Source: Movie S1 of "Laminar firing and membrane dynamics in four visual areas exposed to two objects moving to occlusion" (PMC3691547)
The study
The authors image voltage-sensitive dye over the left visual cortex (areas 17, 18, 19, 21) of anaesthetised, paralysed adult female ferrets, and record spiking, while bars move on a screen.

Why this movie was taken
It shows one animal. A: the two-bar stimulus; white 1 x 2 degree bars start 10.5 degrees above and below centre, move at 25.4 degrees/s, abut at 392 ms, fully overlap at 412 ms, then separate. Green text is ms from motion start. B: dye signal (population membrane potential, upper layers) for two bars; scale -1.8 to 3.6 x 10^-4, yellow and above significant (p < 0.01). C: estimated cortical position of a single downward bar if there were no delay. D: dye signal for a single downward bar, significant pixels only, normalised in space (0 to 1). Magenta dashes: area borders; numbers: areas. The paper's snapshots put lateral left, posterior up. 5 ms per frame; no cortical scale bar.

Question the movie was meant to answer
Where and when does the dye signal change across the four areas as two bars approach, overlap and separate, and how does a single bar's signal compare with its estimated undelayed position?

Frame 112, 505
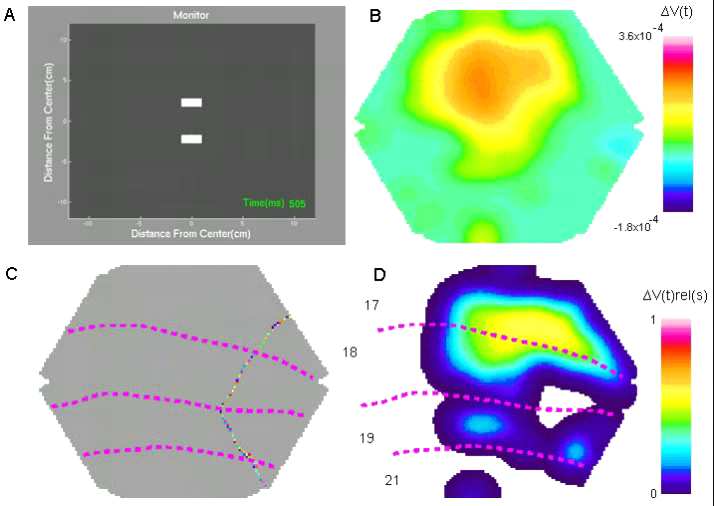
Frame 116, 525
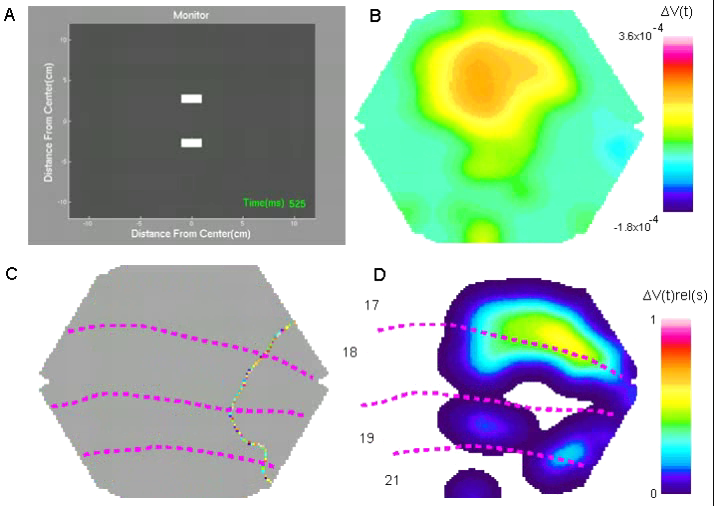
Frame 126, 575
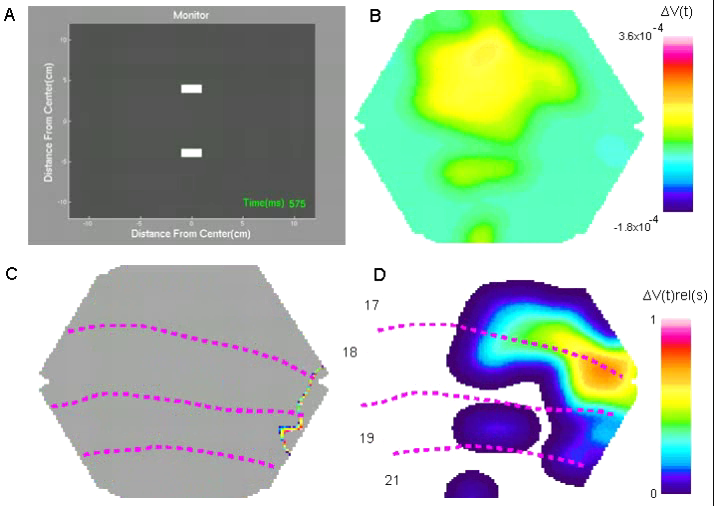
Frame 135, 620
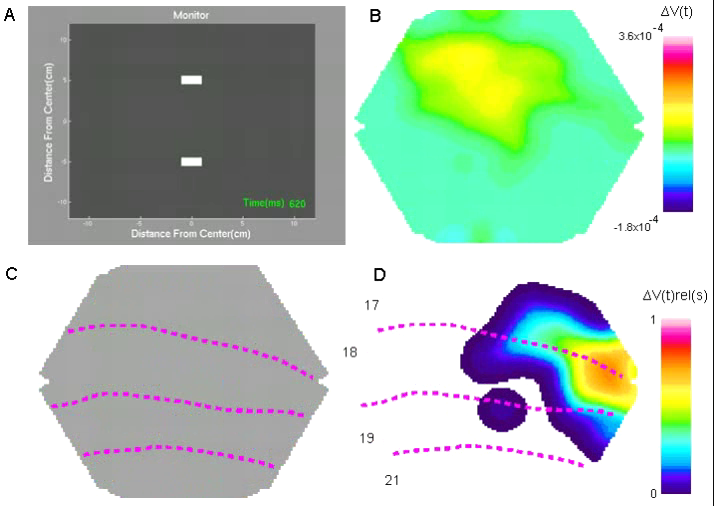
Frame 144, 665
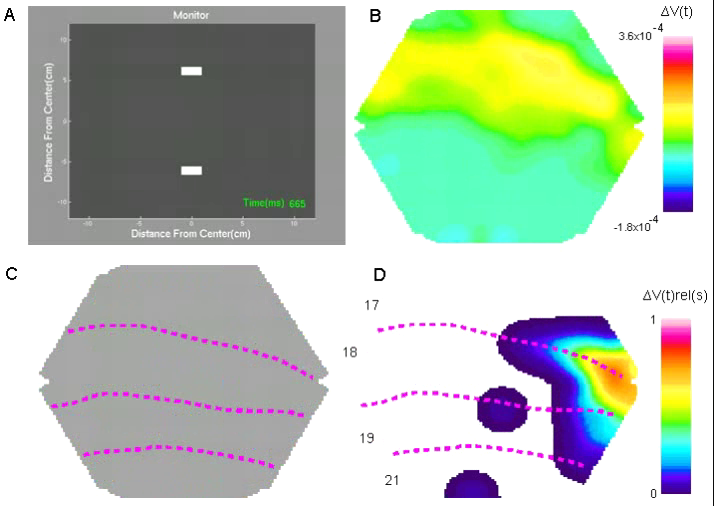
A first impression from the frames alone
Areas 19/21 respond to bars coming in but hardly to bars going out, while 17/18 recover. Seen: with bars 5-7 degrees from centre on approach (about 140-215 ms), both ends of 19/21 hold strong significant foci. With the bars back at similar distances on departure (about 610-690 ms), a significant band re-forms along 17/18 at about 620-670 ms but 19 and 21 stay near baseline. The single bar still gives significant medial 19 activity in this period. Inference: after crossing, 17/18 activity no longer recruits 19/21 as before. Candidate causes are longer-lasting adaptation or inhibition in the anterior areas, failure of feedforward transfer, or the absence of the onset transient that helped on approach. This area-selective asymmetry is a more specific clue than a general weakening.

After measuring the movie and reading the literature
Anterior visual areas stay quiet as bars separate
In one ferret, a weak late response to two separating bars shows in visual areas 17 and 18 but not above threshold in 19 and 21; the paper's 14-animal averages do not show 19/21 falling silent, so the pattern gives no support for a failure specific to those areas, and its cause in this animal is untested.

What could not be tested comes first. The movie is one animal, its display is thresholded, no condition has two bars starting at the centre, and the single-bar maps could not be summed numerically. The cause is therefore untested.

The observation is real in that animal (1 of 1). As two bars approach, areas 19 and 21 depolarise strongly, with means of 2.1 and 2.3 x10^-4 at 200 ms, above 17 and 18. On departure a band returns along 17/18 at about 620-670 ms: 6 of 6 border sites reach 0.78-1.24 at 640 ms, while 6 of 6 sites along 19/21 stay in the baseline colour from 600 to 700 ms.

Its size is limited. Baseline colour means not significant rather than silent. The 17/18 return is about a third of its inbound level and lasts some 60 ms. Allowing 50 ms of cortical delay, the asymmetry holds at 4-5 degrees, but at 6-7 degrees 17/18 are flat or negative too. Area 19 also joined the earlier rebound at 540 ms.

A failure specific to 19/21 is not supported. Across 14 animals, the two-bar 19/21 signal at 600-700 ms is about 0.40-0.45 x10^-3, some 55-60% of inbound and about equal to the departing bar alone. Significant shortfalls from the single-bar sum at 19/21 lie near 450-560 ms, outside the claimed outbound window. The three-animal derivative movie lacks the late 17/18 band. In this animal the 19/21 share of a single bar's response also falls, from about 0.7 to 0.2-0.36, though that compares lateral with medial cortex.

An ordinary mixture is likeliest, at about 50%: each arriving response adds to the undershoot left by the other bar, then the display cuts it. Medial 19 and medial 17/18 fit that sum by eye in Figure 2. Three other places do not fit well: lateral 19 is lower than predicted, and lateral and central 17/18 are higher. The 14-animal traces also hint at slightly better recovery in 17/18 than in 19/21, untested between areas. Loss of the onset boost may contribute.

The authors already give delayed inhibition left by the first bar as their account for depressed spiking, and their later study (PMC5360108) reports excitation moving away from centre in 17/18 (7/7) and 19/21 (7/7) for a crossing bar, followed by inhibition. Figure 2 plots the pattern without remarking on it. Low interest.

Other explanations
1. Longer-lasting inhibition or adaptation in 19/21 (about 15%). For: 19/21 flat at 600-700 ms here, lateral 19 below the rough sum; in Figure 3 the two-bar signal keeps about 55-60% of its inbound level at 19/21 against roughly 65-75% at the lateral-column 17/18 site, a mild gradient in the claimed direction (eye readings, overlapping SEM; no test between areas). Against: 14-animal 19/21 at 600-700 ms is about 0.40-0.45 x10^-3, about equal to the departing bar alone; the deepest single-bar undershoot is in area 18. 2. Failed feedforward transfer (about 5%). For: 17/18 signal without 19/21. Against: 14-animal average shows 19/21 still driven; 17/18 spiking is itself depressed. No 19/21 spiking exists to test it. 3. Loss of the onset and pre-excitation boost (about 25%, may add to the main reading). For: inbound 19/21 led 17/18 at 120-180 ms and merging pre-depolarisations are described there. Against: 14-animal single-bar levels at 19/21 are similar inbound (about 0.45-0.58) and outbound (about 0.35-0.5). 4. Edge or coverage loss (about 5%). Against: the same sites reached about 3 inbound.

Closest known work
Nearest: PMC3691547 (opened), same data: Figure 2 shows the pattern and the text gives delayed inhibition where the second bar meets cortex used by the first; it does not single out 19/21. PMC5360108 (opened), same lab: includes bars starting at centre and moving out, and single crossing bars; for the upward crossing bar, excitation moving away from centre in 17/18 (7/7) and 19/21 (7/7), and matched delayed inhibition in all four areas. It does not analyse two-bar departure by area. PMC4725118 (opened): human fMRI, adaptation in most extrastriate areas looks inherited from V1; different species and time scale. PMC2441438: listed, not opened. PMC2742661 (Harvey 2009, single-bar predecessor): not available. Left as new: only the one-animal remark that the late 17/18 band comes without significant 19/21 signal, not borne out by the 14-animal traces.

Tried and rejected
Matched eccentricity with 0, 50 and 80 ms delay: the 19/21 deficit survives at 4-5 deg, but at 6-7 deg with 50 ms delay 17/18 are also flat or negative. First panel-D decodes were contaminated by magenta lines and background; a check excludes these. Numerical decoding of Figure 2 and a pixel sum of single-bar maps could not be run; Figure 2 and 3 values are eye readings from low-resolution images. Area outlines were digitised by hand. Unthresholded data were not available.

